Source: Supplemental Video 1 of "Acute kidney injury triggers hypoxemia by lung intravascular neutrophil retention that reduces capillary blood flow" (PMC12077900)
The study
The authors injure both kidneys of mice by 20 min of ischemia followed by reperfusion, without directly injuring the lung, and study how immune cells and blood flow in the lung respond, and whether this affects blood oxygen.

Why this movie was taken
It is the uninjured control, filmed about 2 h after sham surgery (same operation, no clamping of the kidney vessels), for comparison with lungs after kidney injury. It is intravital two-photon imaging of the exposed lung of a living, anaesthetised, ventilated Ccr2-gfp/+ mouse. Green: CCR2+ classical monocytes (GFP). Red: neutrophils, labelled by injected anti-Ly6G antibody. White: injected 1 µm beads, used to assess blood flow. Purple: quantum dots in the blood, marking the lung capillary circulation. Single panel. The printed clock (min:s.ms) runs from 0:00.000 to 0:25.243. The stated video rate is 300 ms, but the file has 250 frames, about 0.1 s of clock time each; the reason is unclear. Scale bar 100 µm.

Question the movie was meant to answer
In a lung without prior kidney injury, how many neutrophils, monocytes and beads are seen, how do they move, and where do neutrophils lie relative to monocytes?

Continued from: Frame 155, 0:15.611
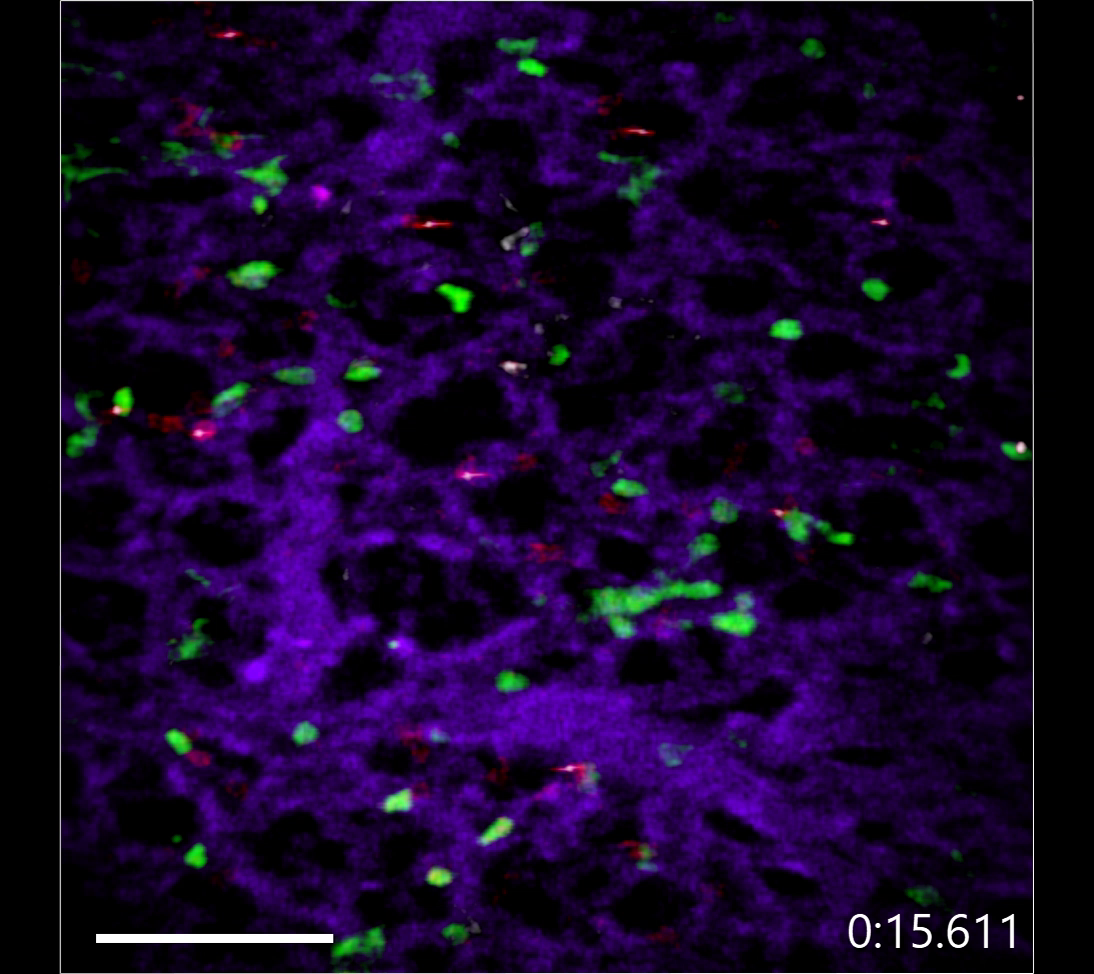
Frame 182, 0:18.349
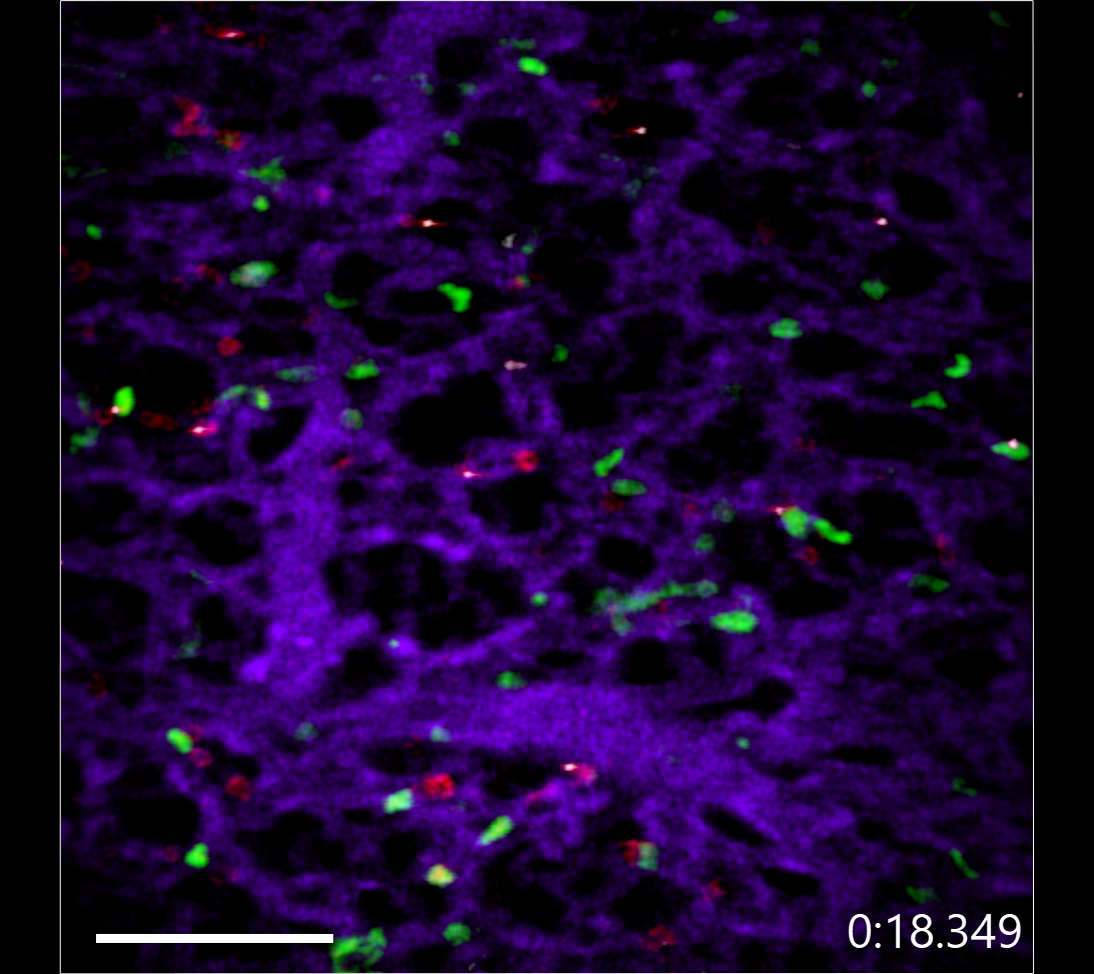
Capillary flow brings both a monocyte and a neutrophil to new sites. Between 16.6 and 16.9 s a GFP+ cell, probably a monocyte, shoots along the broad vessel believed to be an arteriole, turns into a side capillary and lodges beside a resting CCR2+ monocyte, about 65 µm in 0.3 s. It stays there to the end of the interval in both tissue layers, so monocytes too arrive by flow.

At the edge of the other broad vessel, a Ly6G+ cell creeps roughly 15 µm past a faint GFP+ cell from about 16.1 to 17.2 s. It then jumps about 20 µm within 0.2 s to lie beside a stationary monocyte, where it stays for at least 0.9 s. Creeping and then jumping fits a deformed cell forced through a tight segment and released; crawling is far too slow. The monocyte may narrow the new site, or the neutrophil may be wedged or adhering; binding is unproven.

A bright Ly6G+ body over the arteriole-like vessel, seen only near 17.8 s, is probably a neutrophil passing with the flow. The neutrophil that lodged beside an alveolus during the previous seconds still returns whenever its layer does, and most other leukocytes hold still.

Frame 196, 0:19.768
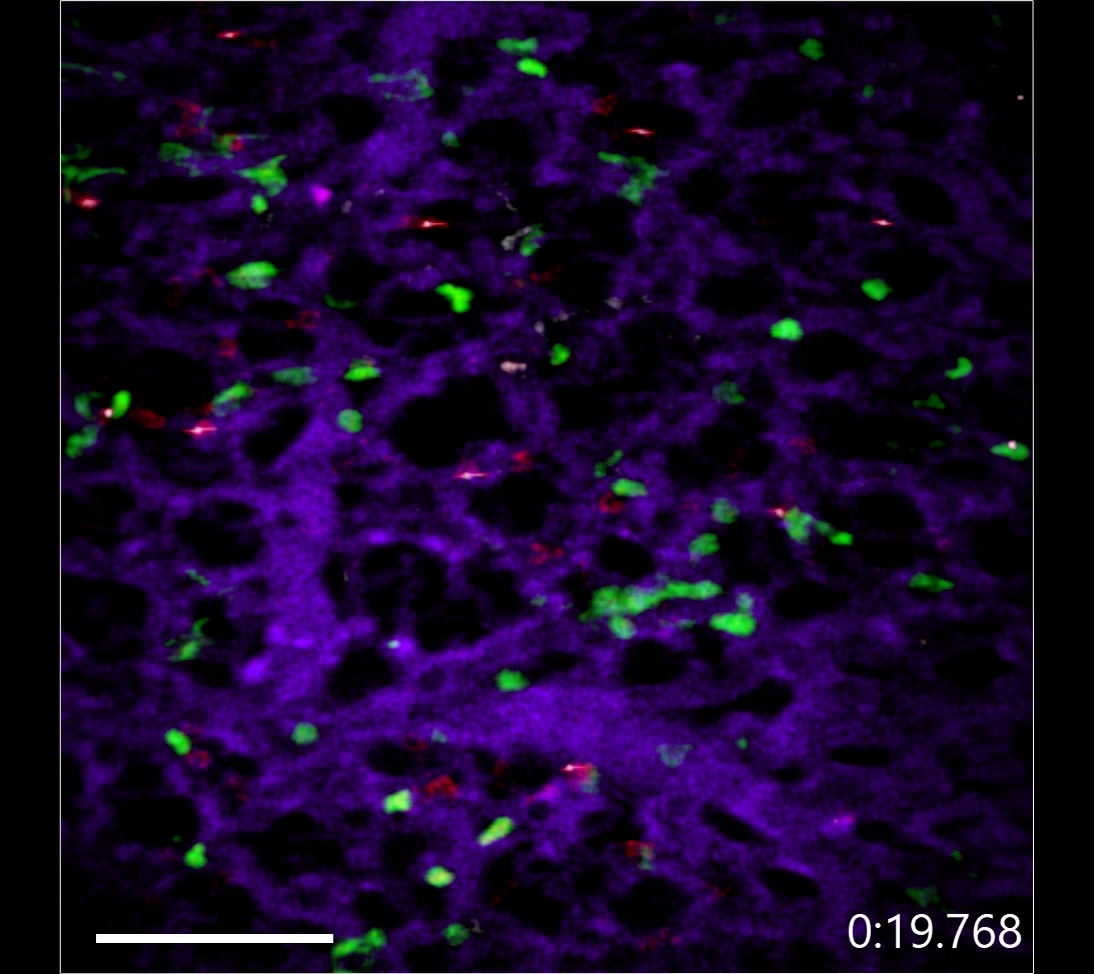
Blood flow carries individual neutrophils through this sham lung while most of the lodged pool stays put. One Ly6G+ cell runs out of the tapering end of the arteriole-like vessel between 18.8 and 19.1 s, covering about 35 µm at over 100 µm/s on the printed clock. It does not pass straight through but slows beside an alveolus, where it dims by about 19.5 s. A neutrophil took the same route near 10 s.

A bead-bearing neutrophil appears beside the branched GFP+ cell at 19.0 s and pauses against the small rounded GFP+ cell. It is then carried about 55 µm within 0.2–0.3 s and is nearing the edge of the field by 19.8 s. The bead moves with it, so beads on neutrophils travel with their carriers. Neutrophils near 1.5 and 13.3 s used this capillary path too, so flow probably favours certain channels.

Another bead-bearing neutrophil settles near the branching end of the other broad vessel by 19.7 s. The monocyte that arrived near 16.9 s shrinks from view by about 19.0 s, either carried on or slipping out of the plane. The merged GFP+ group alternates in place with the tissue cycle, and no neutrophil cluster forms.

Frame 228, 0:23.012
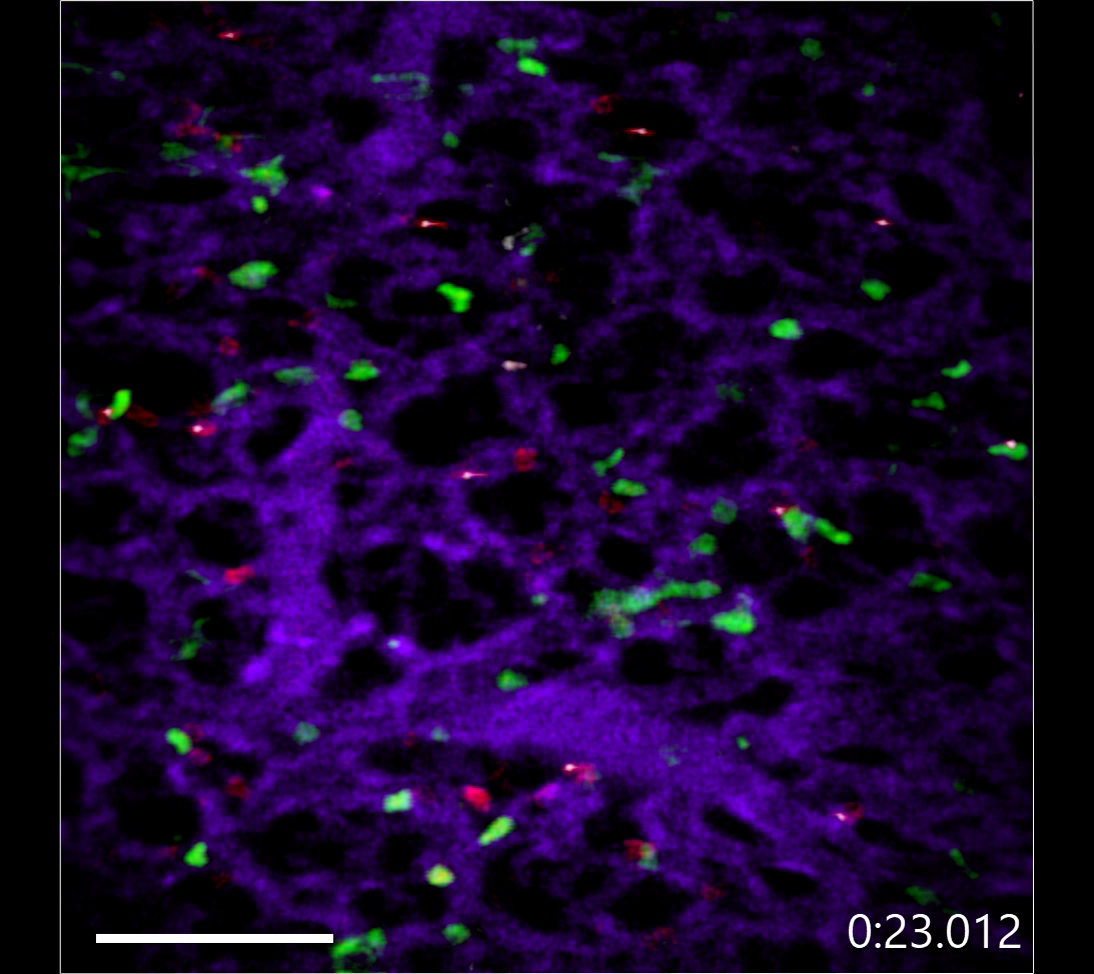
Capillary flow moves several neutrophils in separate steps while the wider pool stays put. A Ly6G+ cell beside a CCR2+ monocyte near the broad vessel barely moves until about 21.9 s, then slips roughly 10 µm by 22.5 s and slightly farther by 23.0 s, ending close to a second monocyte and looking more compact. That pace is too fast for crawling, and its neighbours hold still, so a deformed cell slipping along a capillary fits better than tissue motion. Its first monocyte contact was therefore not firm enough to hold it.

A neutrophil leaves the side of the arteriole-like vessel at 21.9 s and lodges just outside it by 22.1 s, where one left near 2.7 s. It stays through both tissue layers, so it is an arrival. Near 21.0 s another is drawn out into a long shape beside two monocytes, moves about 25 µm in 0.1 s and is gone, a passing cell that did not stop.

The bead-bearing neutrophil near the branched GFP+ cells slides out of the field by 20.0 s, carrying its bead. The merged GFP+ group again alternates in place, and these separate movements form no neutrophil cluster.

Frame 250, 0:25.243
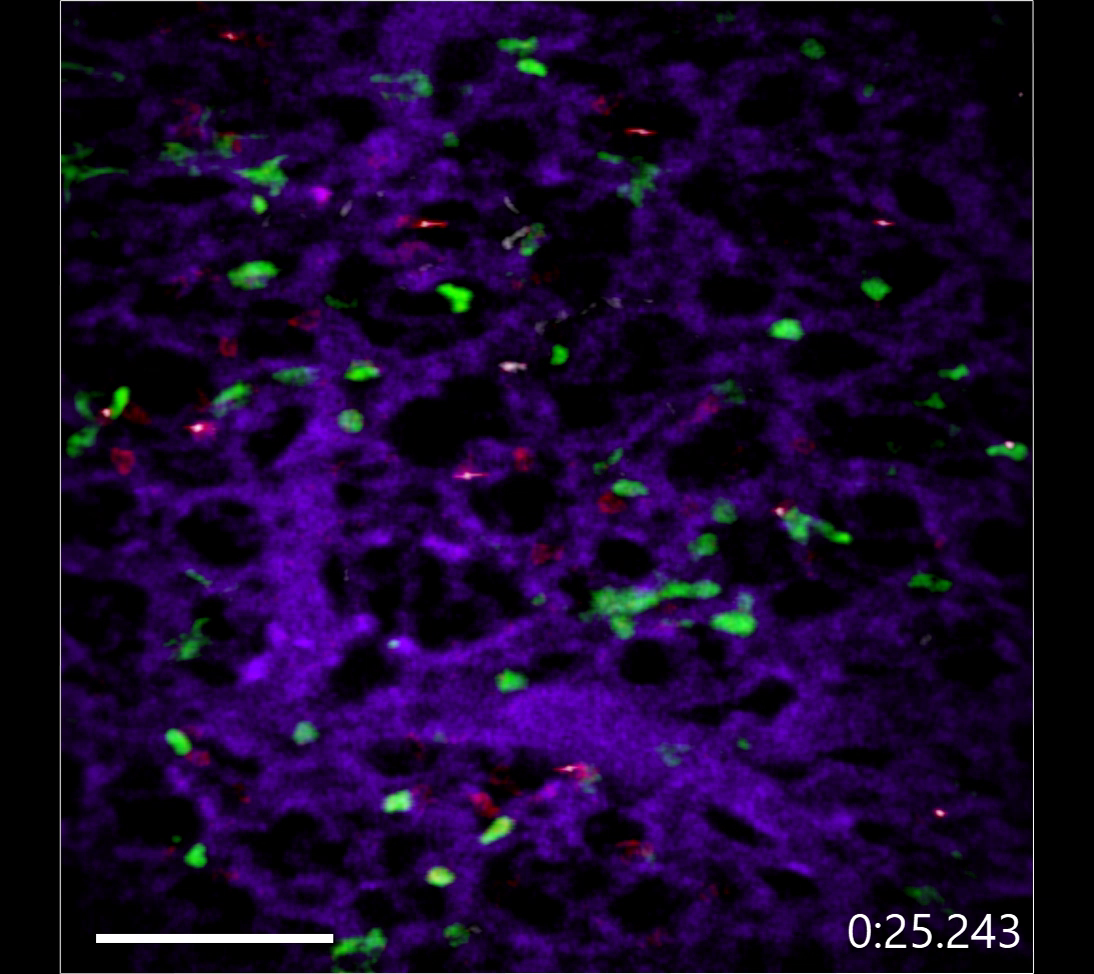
Blood flow carries neutrophils through the lung in stop-and-go steps, while the lodged pool around them holds still. The neutrophil that lodged outside the arteriole-like vessel stays until 23.8 s, stretches round an alveolus within 0.2 s, slows, and rests beside another alveolus at 25.2 s, about 80 µm in all. Nearly every image shows it, so this is one cell, and it repeats the path a neutrophil took from 2.7 to 4.4 s. The shared route and stops suggest that capillary geometry sets where cells pause.

A bead-bearing neutrophil barely moves until 24.1 s, jumps about 30 µm by 24.3 s, then creeps about 10 µm. Its Ly6G signal ends up small around the bead, perhaps because the cell is deformed or partly out of plane. This supports beads travelling with neutrophils, which limits them as tracers of free flow.

Another neutrophil appears against the merged GFP+ group at 23.3 s, leaves it by 24.0 s and is lost near 24.5 s, so proximity to CCR2+ cells did not hold it. From 24.9 s one more pauses beside two monocytes and is moving off at 25.2 s, where one passed near 21.0 s. Most monocytes stay put and no neutrophil cluster forms, leaving a lodged pool in a perfused bed as the baseline.

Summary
The sham lung holds leukocytes within a perfused capillary bed, and neutrophils move through it in stop-and-go steps. Quantum-dot plasma fills the mesh around the alveoli throughout. Of about 55 GFP+ sites in the first second, 53 are still occupied in the last; for Ly6G+ neutrophils it is about 37 of 50. In other work, lung capillaries are narrower than neutrophils, which deform and pass slowly (PMC12126238).

Flow moves individual cells on. A CCR2+ monocyte leaves a neutrophil and jumps about 25 µm before 3.2 s, then lodges to the end; two other GFP+ cells travel 40–65 µm and stop, near 4.7 and 16.9 s. Neutrophils run 35–80 µm between pauses (for example 3.2–5.0, 9.9–10.1, 13.2–14.4, 18.8–19.4 and 23.8–25.2 s), at up to 200 µm/s or more on the printed clock. Others squeeze or slip only micrometres (from 11.5 s, and near 22 s). If images are really 300 ms apart, speeds are about threefold lower, still too fast for crawling. No neutrophil cluster grows.

A strictly regular tissue cycle swaps layers in nearly alternate images, making lodged cells dim and return. On the printed clock its rate suits a heartbeat; with 300 ms spacing it would suit ventilation.

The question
The movie answers this partly. About 40–60 GFP+ bodies, 30–40 Ly6G+ neutrophils and roughly ten bead-like points are visible at once; layer changes and overlap make the counts approximate. Most monocytes stay put, while neutrophils are a mixture of lodged cells and cells that jump. Most bead-like points are stationary, often on leukocytes, and several move with neutrophils, so free bead flow is poorly resolved. Neutrophils lie both alone and beside monocytes. Some pairs last, but others separate (1.5–3.2, 21.9–23.0, 23.3–24.0 s), and one plane cannot prove binding or exceed-chance proximity. Measured the same way, the kidney-injury movie shows roughly 130–145 Ly6G+ bodies, 120 or more GFP+ bodies and 70–100 bead-like spots, but that compares only one field with one field.

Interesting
1. Moving neutrophils reuse the same paths. Three pass the small rounded GFP+ cell by the branched cell (1.5, 13.3, 19.0 s), two leave the side of one broad vessel round the same alveoli (2.7, 21.9 s), and two leave its tapering end (9.9, 18.8 s). Cells always left this vessel, so it is probably an arteriole. I am confident of the routes, less so of the vessel type. Mapping flow in three dimensions would test whether preferred channels or adhesive sites set the pauses.

2. Many bead-like points sit on neutrophils, and several travel with them; two GFP+ cells also seem to carry them. Leukocytes may bind or engulf beads, turning a flow tracer into a cell tag. I am fairly confident of the association, not of uptake. Z-stacks, membrane dye and beads coated to resist uptake would test this.

3. Neutrophils change site more often than CCR2+ cells, although at least three GFP+ cells move. Monocytes may be held more firmly, or many GFP+ cells may lie outside the blood: branched GFP+ cells, strongest in one tissue layer near collagen-like wisps, may be interstitial macrophages or monocyte-derived cells and would inflate a count of classical monocytes. My confidence is moderate. Intravascular CD45 labelling with Ly6C, CD64 and MHC II staining would identify them, integrin blockade would separate wedging from adhesion, and second-harmonic detection would identify the wisps.

